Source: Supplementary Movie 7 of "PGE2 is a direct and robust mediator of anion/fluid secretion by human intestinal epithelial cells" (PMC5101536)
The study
The authors grow human intestinal epithelial cells as 3D organoids in Matrigel, under conditions that keep them undifferentiated, as a model of crypt cells. They add candidate secretagogues and use changes in organoid cross-section area as a readout of fluid movement into the inner space. Most organoids come from uninflamed mucosa of Crohn's disease patients.

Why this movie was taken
It is one of a set testing six endogenous mediators one at a time. Here jejunal organoids, 3 days after passage, receive serotonin (10^-3 M). It is a single-panel, phase-contrast view with no fluorescent marker; grey levels are not a molecular signal. The methods give 1-min imaging intervals for up to 60 min, at 37 °C and 5% CO2. The printed clock runs from 0 hr 00 min to 1 hr 00 min; the exact moment of addition relative to the first frame is not stated. Scale bar 100 µm.

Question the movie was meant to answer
Does the size or shape of the organoids change over the hour with serotonin, and if so when and by how much?

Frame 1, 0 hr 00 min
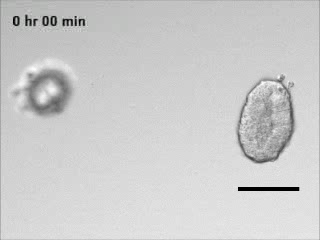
The in-focus organoid is a closed sac of jejunal epithelium, one cell layer thick, kept crypt-like by its culture conditions. In such organoids the basal side normally faces the Matrigel and the apical side lines a sealed lumen. Crypt cells typically load chloride basolaterally through NKCC1 and release it apically, largely through CFTR; sodium and water follow, so net secretion inflates the sac. Serotonin reaches the basal side first, as it would from enterochromaffin cells in the gut. In other preparations it drives secretion both through enteric nerves and through epithelial receptors that raise cAMP or calcium. With no nerves here, the experiment asks whether the epithelium alone can respond.

At the start, this organoid looks little inflated. It is an oval of roughly 90 by 135 µm, its thick wall surrounds a faint, elongated central zone that is probably a narrow lumen, and fine lines crossing the wall on one flank are probably lateral borders between tall cells. It therefore has room to swell by thinning its wall. A few cells or fragments cling outside one end. The second organoid lies out of focus, so its lumen and area are less reliable. With one time point, neither secretion nor a serotonin response can be judged yet.

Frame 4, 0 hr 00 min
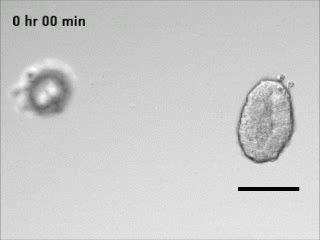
Neither organoid visibly changes here, and the clock still reads 0 hr 00 min, so this is probably the same time point shown again and not evidence that the epithelium resists serotonin. The in-focus organoid keeps its outline, thick wall and faint central zone, and the cells or fragments outside its end stay in place. Even if serotonin were already present, it would still have to diffuse through the Matrigel, engage basal receptors and open apical anion channels before enough water followed to move the wall. The unchanged view gives a steady reference for later area measurements, but says nothing yet about secretion.

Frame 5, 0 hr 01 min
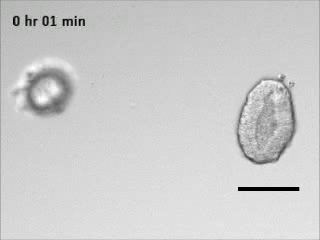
The in-focus organoid now shows its architecture more clearly: a spindle-shaped central zone, roughly 35 µm wide and 90 µm long, sits inside a wall a little under 30 µm thick with fine radial striations. This supports the earlier reading of a narrow lumen lined by tall columnar cells. The basal outline has also stepped outward by about 1–2.5 µm along both flanks and the lower end, so the sac is about 3 µm wider and its apparent cross-section roughly 3–4% larger.

A sharper lumen and a larger outline together could mean that the first secreted fluid is parting the apical surfaces and pushing the wall outward. A small focus shift could explain both equally well: the rim has softened, the attached fragments change in appearance, and the blurred second organoid shows a larger outline and a wider bright core in the same minute. Its core therefore cannot be taken as swelling. If chloride and water are entering, the lumen should keep widening and the wall thinning, with area continuing to rise.

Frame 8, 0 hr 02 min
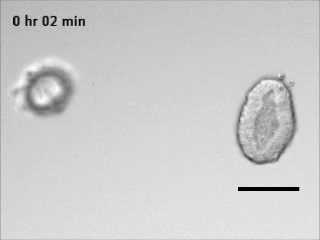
The in-focus organoid may be starting to collect fluid. Its spindle-shaped lumen looks broader, about 39 µm at mid-length against roughly 34 µm a minute ago, mainly because the apical border facing the second organoid has retreated by 3–4 µm, while the opposite border moves by only about 1 µm. The basal outline edges out by about 1 µm along the flanks, so apparent cross-section area, the study's readout, rises by another 1–3%.

If the widening is real, the epithelium is making room mostly by shortening or compressing its tall cells at the apical side, as expected when chloride and water first enter a slack lumen. This is the second step in the same direction, which mildly favours early secretion. However, the rim, wall striations and attached fragments have softened at the same time, so a focal shift could again be exposing a wider section. The second organoid's blurred outline and core also spread further in this minute, which fits a shared focus change at least as well as swelling. Whether serotonin is responsible cannot be told without its addition time or an untreated control.

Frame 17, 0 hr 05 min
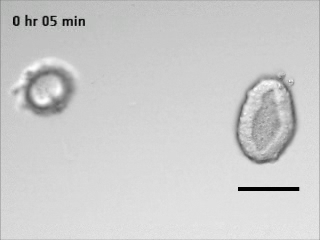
The in-focus organoid appears to keep opening its lumen, with little further enlargement of the sac in these three minutes. The lumen is now roughly 46 µm across at mid-length, against about 39 µm before. Both apical borders have retreated by 3–4 µm, so the wall thins by a few micrometres on each flank, and the ragged edge has become a smoother curve, as expected if fluid is parting folded apical surfaces. The basal outline moves by only about 1–2 µm, so area gains no more than about 2%, far less in proportion than the lumen.

A wider lumen inside a nearly fixed outline means that the epithelium is being redistributed out of this plane, or that its cells are losing volume as they export chloride and potassium. A changed optical section remains an alternative: the rim is blurrier, one attached fragment has blurred while the other sharpened, and fine grains now visible over the lumen may be cells above or below it, seen end-on. The second organoid shows no reliable swelling.

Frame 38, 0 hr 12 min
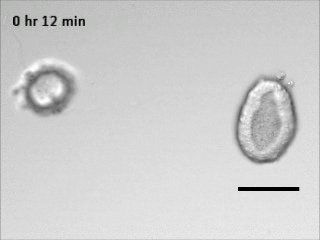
The in-focus organoid's epithelium is still making room inside, but slowly: its lumen gains about 3 µm at mid-length in seven minutes, reaching about 49 µm from about 46 µm. The lumen also rounds out at its lower, formerly pointed end, while the basal notch at the adjacent lower flank fills and smooths away. Rounding on both faces of the wall is what slight luminal pressure on a slack epithelium would produce, although cells relaxing or shifting their shape could do the same without net secretion.

The outline moves by only about 1–2 µm, most clearly outward on the side away from the second organoid, adding roughly 2–3% to the apparent area; since the first frame it has gained about 7–11%. That is weak beside a strong secretory response: in the same series, organoids given prostaglandin E2 or acetylcholine enlarge by about 50% and 37% by this time. Slow focal drift remains possible, since one attached fragment has softened again. The second organoid shows no measurable swelling.

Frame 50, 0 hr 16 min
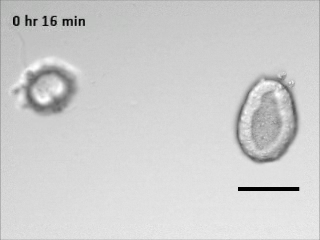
The in-focus organoid's epithelium has nearly stopped making room: its lumen gains at most 1–2 µm, to about 50 µm across, and cross-section area changes by less than 1%. The outward step of about 1 µm on the flank facing away from the second organoid is matched by the attached fragments and by the second organoid itself, so it is mostly drift of the gel or stage.

The wall is no thinner, and radial striations, probably lateral borders between tall cells, show again on the flank facing the second organoid. The lumen's upper shoulder on that side also looks more angular. Cells stretched by rising luminal pressure should instead flatten and smooth out, so any secretion is probably slight or balanced by absorption or leak. A small focus change could also sharpen these borders, which weakens the earlier reading of rounding as a sign of pressure. The second organoid shows no measurable swelling. With the addition time unknown, a delayed serotonin response remains possible.

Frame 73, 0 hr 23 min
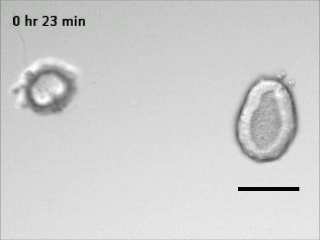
The in-focus organoid's epithelium stays close to a steady state, with almost no net swelling over these seven minutes. Its basal outline moves by only about 1 µm and cross-section area gains about 1% at most, leaving it roughly 8–13% above the first frame. The lumen gains 1–2 µm in width, to about 52 µm, mainly where the apical border facing the second organoid edges outward, and the angular upper shoulder softens slightly but persists. The wall remains thick, so its cells are not visibly being stretched.

This continues the earlier slow change at a much lower rate and argues against strong secretion: sustained chloride and water entry should by now have smoothed the shoulder and kept pushing out the basal face. Probably any fluid entry is small or balanced by absorption or leak, although slow cell-shape change could move the apical border just as well. The striations on that flank have softened too, so a slight focus change could account for the whole gain. The second organoid shows no measurable swelling either.

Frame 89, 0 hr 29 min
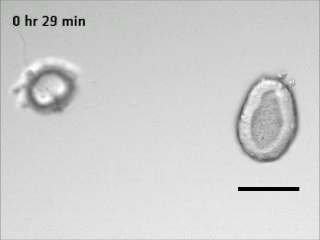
The in-focus organoid's epithelium holds steady, with no net fluid gain or loss visible over these six minutes. The lumen stays near 52 µm across, the wall keeps its thickness and the angular upper shoulder persists. Both flanks shift about 1 µm in the same direction, as do the attached fragments, so the sac has moved slightly without growing, and its cross-section area changes by less than 1%. The slow widening of the lumen has therefore levelled off, as expected if a small early fluid entry has ended or is now balanced by absorption or leak. It would look the same if the earlier gain was only a focus change.

In mouse jejunal and colonic mucosa, serotonin on the basal side raises secretory current rapidly (PMC10909488). A gain of only about 10% in half an hour, mostly early and mixed with focus change, thus makes a strong direct epithelial response unlikely, unless serotonin was added late. Low receptor expression in these crypt-like cells, or the missing enteric nerves, could explain this, but the movie tests neither. The second organoid shows no measurable swelling.

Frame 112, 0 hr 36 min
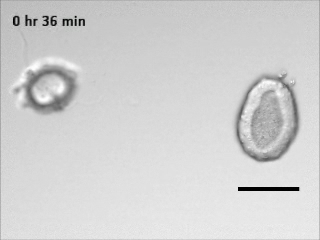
The in-focus organoid's epithelium remains at steady state, with no visible net fluid movement in either direction over these seven minutes. The basal outline stays within about 1 µm, the lumen remains slightly over 50 µm across and the wall is as thick as before. The angular upper shoulder may be a little softer, but this is too small to separate from a focus change. The second organoid also keeps its outer size.

The longer plateau argues further against a slowly building response, since even modest sustained chloride and water entry should accumulate in a sealed lumen. It does not show that transport is silent: secretion matched by absorption or leak would look the same. Nor does it show where a response would fail. Serotonin receptors may be scarce, or their signal too weak to open apical channels; only a later stimulus such as forskolin would show that this sac can swell.

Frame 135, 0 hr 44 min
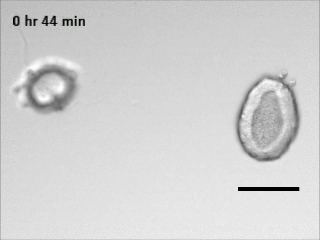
The in-focus organoid's epithelium stays close to steady state, with no net fluid gain visible over these eight minutes. Its lumen stays about 52 µm across, and its wall remains thick, with the angular upper shoulder still present. The basal outline draws in very slightly, so cross-section area slips by a little over 1%. This is too small to call fluid loss, because the lumen does not narrow and a slight focus change could trim the outline as much. The second organoid shows no measurable swelling.

The one other hint of change is local: the basal surface on the lower flank, facing away from the second organoid, has become slightly more angular, with a shallow dent from about 40 min onward. A few cells there may be shifting shape or tension, although a small focus change could also bring out the dent. Rising luminal pressure should instead round this surface and enlarge the sac, so neither change supports delayed secretion. The plateau has now lasted about 20 minutes, making a slow-onset serotonin response less likely, though balanced secretion and absorption remain possible.

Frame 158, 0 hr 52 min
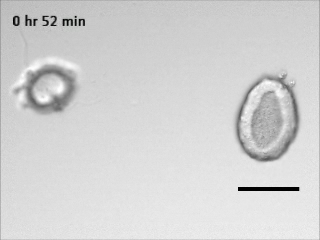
The in-focus organoid's epithelium remains at steady state, with no net fluid movement visible over these eight minutes. Its basal outline shifts by no more than about 1–2 µm, its lumen stays slightly over 50 µm across, and its wall is still thick, with the angular upper shoulder in place. Cross-section area is therefore flat at 52 min. The shallow dent on the lower flank has neither deepened nor rounded out, so it shows neither rising luminal pressure nor continuing contraction.

The second organoid keeps its outer size; the small changes in its core and attached debris look like a slight focus change. Neither sac shows the shrinkage or cell shedding that would suggest the high serotonin dose is damaging the epithelium, although phase contrast cannot show that transport is intact. The simplest reading is that serotonin alone produces little or no net secretion in these two crypt-like organoids, with balanced secretion and absorption still possible.

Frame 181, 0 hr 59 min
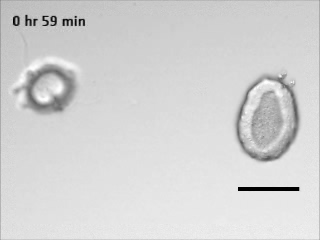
The in-focus organoid's epithelium ends the hour without visible net fluid gain in its last stretch. Its lumen remains about 52 µm wide at mid-length, its wall is thick and its basal outline holds within about 1 µm over these seven minutes. The upper flank facing the second organoid has become slightly more angular, with its basal surface flatter and the apical shoulder edging into the lumen. Cells there may be adjusting shape or tension, though a slight focus change could contribute; late secretion should instead round and thin this wall. The second organoid keeps its outer size.

Measured along the dark rim, the sac is now roughly 96 by 132 µm, against about 88 by 133 µm at the start: it has become broader without lengthening. That modest gain, about 7–11% in cross-section, was made in the first 20 minutes or so and partly coincided with a focus change. Serotonin probably evokes little or no sustained net secretion in these nerve-free, crypt-like organoids, but two sacs without a control or a forskolin challenge cannot separate missing receptor signalling from balanced transport.

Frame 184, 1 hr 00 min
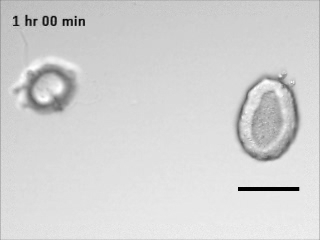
Neither organoid visibly changes in this last minute, so the movie ends with the jejunal epithelium at steady state. The in-focus sac keeps its basal outline, its thick wall and a lumen of about 50 µm. The flattened upper flank facing the second organoid also persists, so those cells have neither relaxed nor been rounded out by luminal pressure. The second organoid's size and core are unchanged.

One minute adds little on its own, but it extends the plateau to the end of the hour with no late swelling. The main trend was the early widening of the lumen, mostly in the first five minutes, with a smaller broadening of the whole sac, which could be slight fluid entry, cell-shape change or focus drift. Serotonin therefore probably drives little sustained net secretion through this epithelium alone. Its stronger effects in whole intestine may depend partly on enteric nerves, which are absent here, but nerves need not be the whole explanation: in mouse descending colon the response persists when nerves are blocked (PMC10909488). This movie cannot test either idea.

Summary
Jejunal crypt-like epithelium forms a sealed sac. Typically, NKCC1 loads chloride basally and CFTR releases it apically; sodium and water follow and inflate the lumen. At 0 min the in-focus sac had a thick wall and an indistinct, narrow lumen. By 2 min the lumen was clearly visible and about 39 µm wide at mid-length. It reached about 46 µm by 5 min and 52 µm by 23 min, then stayed at about 50–52 µm to 60 min.

Between 2 and 23 min the walls thinned from about 25 to 20–23 µm, measured from the dark rim to the lumen. Rim-to-rim width rose from about 88 µm at the start to 93 µm by 2 min and 96 µm by 23 min, while length stayed at about 131–137 µm. The epithelium therefore made some room early and then plateaued, which fits slight fluid entry, cell-shape change or a different optical section. Sustained inflation did not occur. The second organoid's blurred outline also spread in the first few minutes and then held, but it stayed out of focus.

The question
The movie answers this partly. The in-focus organoid shows no large or progressive swelling. Its apparent cross-section rises by about 4–6% by 2 min and 8–13% by 23 min, holds to about 36 min, then slips by a little over 1% and ends at 7–11% above the start. Its shape becomes slightly broader, with a wider, better-defined lumen and a smoother lower flank.

The rim blurs during the same early period, so the true gain could be smaller. Other movies of the series help to scale it: by one common outline measure, this organoid ends about 12–14% larger, two bradykinin-treated structures about 9–13%, a histamine-treated one 30–35% and an acetylcholine-treated one 56–60%, while one given prostaglandin E2 reaches about 2.6–2.7 times its starting area. Serotonin thus probably produces little sustained net secretion here. Without the addition time, an untreated control or a forskolin challenge of this sac, the early change cannot be assigned to serotonin.

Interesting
First, the lumen widens by about a third between 2 and 23 min, proportionally far more than the outer sac. The columnar cells may shorten, accommodating fluid before area responds. Confidence is moderate for the widening, low for its cause. Confocal z-stacks with a membrane dye would measure lumen and cell volume, and bumetanide would test chloride dependence.

Second, the widening stops by about 23 min. Secretion may have faded, perhaps through receptor desensitisation, or become balanced by absorption or leak. Confidence is moderate for the plateau, low for the mechanism. In mouse mucosa basal serotonin acts largely through 5-HT4 receptors (PMC10909488), so a 5-HT4 agonist and antagonist, with cAMP and calcium reporters and then forskolin, would separate these.

Third, the sac remodels unevenly: a notch on its lower flank smooths by 23 min and a shallow dent appears there after about 40 min, while the upper shoulder facing the second organoid stays angular. Local differences in actomyosin tension or gel stiffness could cause this. Confidence is low because of focus changes. Live actin or myosin imaging, gel beads and blebbistatin would test it.

